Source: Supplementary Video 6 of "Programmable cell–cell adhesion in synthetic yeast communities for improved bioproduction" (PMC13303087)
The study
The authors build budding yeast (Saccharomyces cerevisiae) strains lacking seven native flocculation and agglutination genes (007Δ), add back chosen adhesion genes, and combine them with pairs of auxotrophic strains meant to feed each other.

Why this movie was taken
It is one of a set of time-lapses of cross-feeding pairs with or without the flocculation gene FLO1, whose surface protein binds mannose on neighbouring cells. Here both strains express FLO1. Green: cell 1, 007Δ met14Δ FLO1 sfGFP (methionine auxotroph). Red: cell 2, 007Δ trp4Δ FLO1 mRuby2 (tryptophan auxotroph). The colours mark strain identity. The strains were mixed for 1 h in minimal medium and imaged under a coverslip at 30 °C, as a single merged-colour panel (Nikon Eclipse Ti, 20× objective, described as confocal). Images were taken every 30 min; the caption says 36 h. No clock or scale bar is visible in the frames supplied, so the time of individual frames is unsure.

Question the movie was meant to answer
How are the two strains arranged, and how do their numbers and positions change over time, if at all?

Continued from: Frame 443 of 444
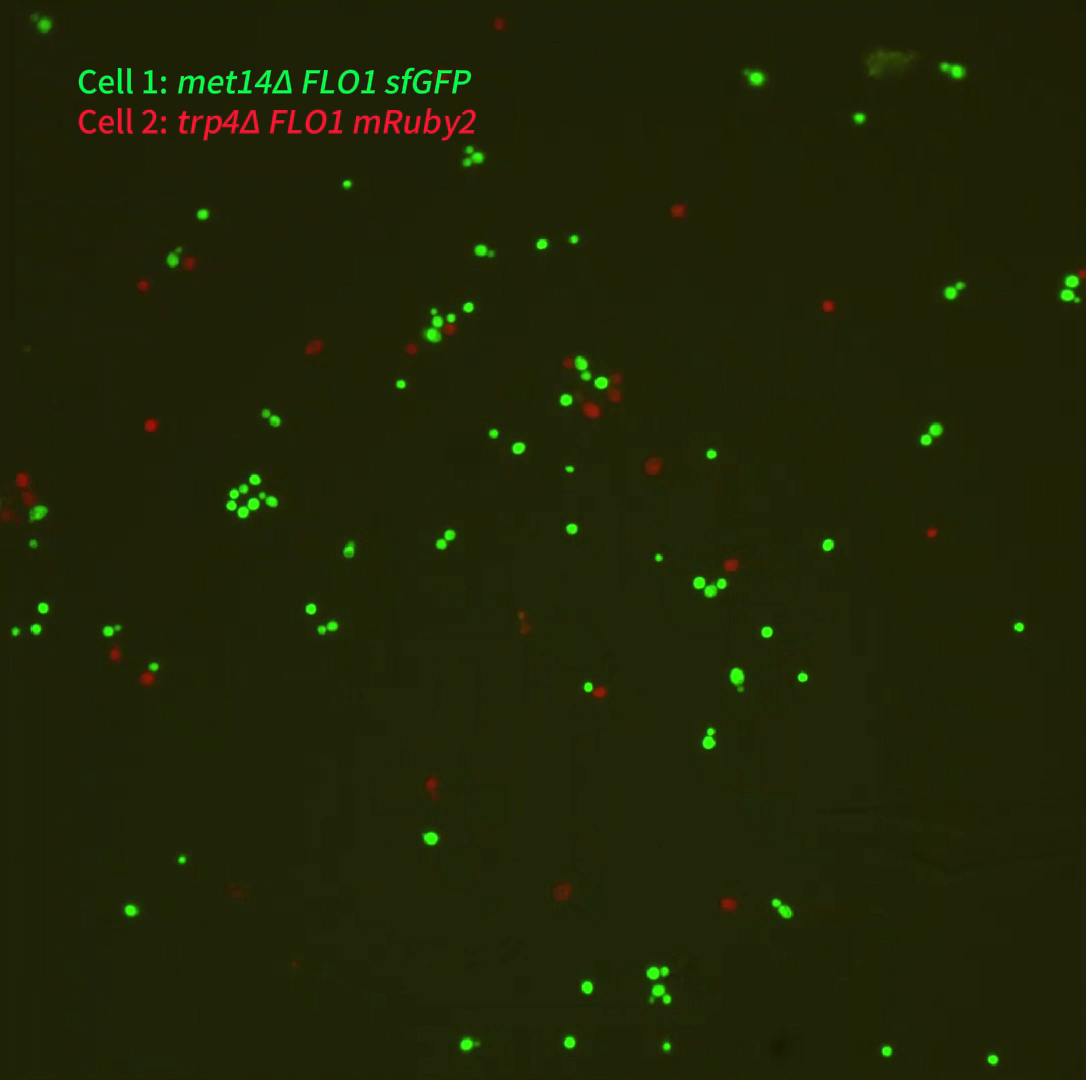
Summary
Each strain lacks an amino acid its partner can make, so sustained growth should depend on exchange once stores run out. Flo1 should join touching cells of either strain. The movie holds 73 images, matching 36 h at 30-min steps; the opening image is held through frame 28. The founders were sparse, with fewer than three met14Δ per trp4Δ. The met14Δ cells budded within 0.5 h (frame 29) but grew slowly for about 10 h, while trp4Δ budded clearly only between 5.5 and 10.5 h (frame 143). By 15.5 h (frame 200) both were multiplying, including groups touching no partner, which fits exchange through the shared medium without proving it. Between about 15 and 25 h, met14Δ area doubled roughly every 6 h. By 30–33 h (frames 362–403) met14Δ formed a dense carpet and many clusters, while trp4Δ held smaller, still growing patches. Loose met14Δ cells were replaced faster than they could divide, so drift joined growth in setting the layout; this turnover faded toward 36 h. From frame 437 the movie replays its start.

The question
The movie answers this largely. The strains began scattered, with some mixed groups (frame 1). Visible area then rose about twentyfold for met14Δ and eight- to ninefold for trp4Δ, mainly as single-strain patches meeting at borders, with small trp4Δ islands inside the carpet (frames 200, 362 and 435). Many groups grew where founders sat, while loose met14Δ cells moved, left or arrived. Contact with a partner neither guaranteed growth nor was needed for it. Areas are rough, because cells enter, stack and dim. In the companion film without FLO1, both strains also grew, met14Δ more than trp4Δ, in separate single-strain patches. FLO1 is therefore not required for that pattern, but that field began several times sparser, so the films do not measure FLO1's effect. Proving cross-feeding needs each strain alone.

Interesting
First, met14Δ expanded earlier and further than trp4Δ. In other work yeast release usable tryptophan but almost no methionine (PMC7619428), so easier methionine supply is not the obvious reason. Hydrogen sulfide from neighbours can feed met14Δ (PMC10729969), and trp4Δ might leak it. The difference is clear, but its cause is uncertain, given unequal founders and arrivals. Measuring tryptophan, methionine and sulfide, and trying a sulfide-trapping medium, would test this.

Second, a few cells of both strains never visibly divided. One trp4Δ cell and a far-side met14Δ cell stayed bright to the end. Another met14Δ cell swelled to about 1.8 times its width, then shrank and vanished between 25.5 and 26.5 h, leaving a faint remnant: probably arrest followed by lysis. Adding the missing amino acid with a viability dye would separate quiescence from damage.

Third, many FLO1 met14Δ cells stayed loosely spaced and mobile, while others held their place. Flo1 display may be low or uneven, or still, sparse conditions may give few contacts. In the companion trp2Δ–trp4Δ FLO1 film, a mixed clump present at the start held together while loose cells spread around it, which favours early contact mattering. I am moderately sure retention is patchy, less sure why. Surface Flo1 staining, added mannose or EDTA, and a density-matched strain without FLO1 would test it.

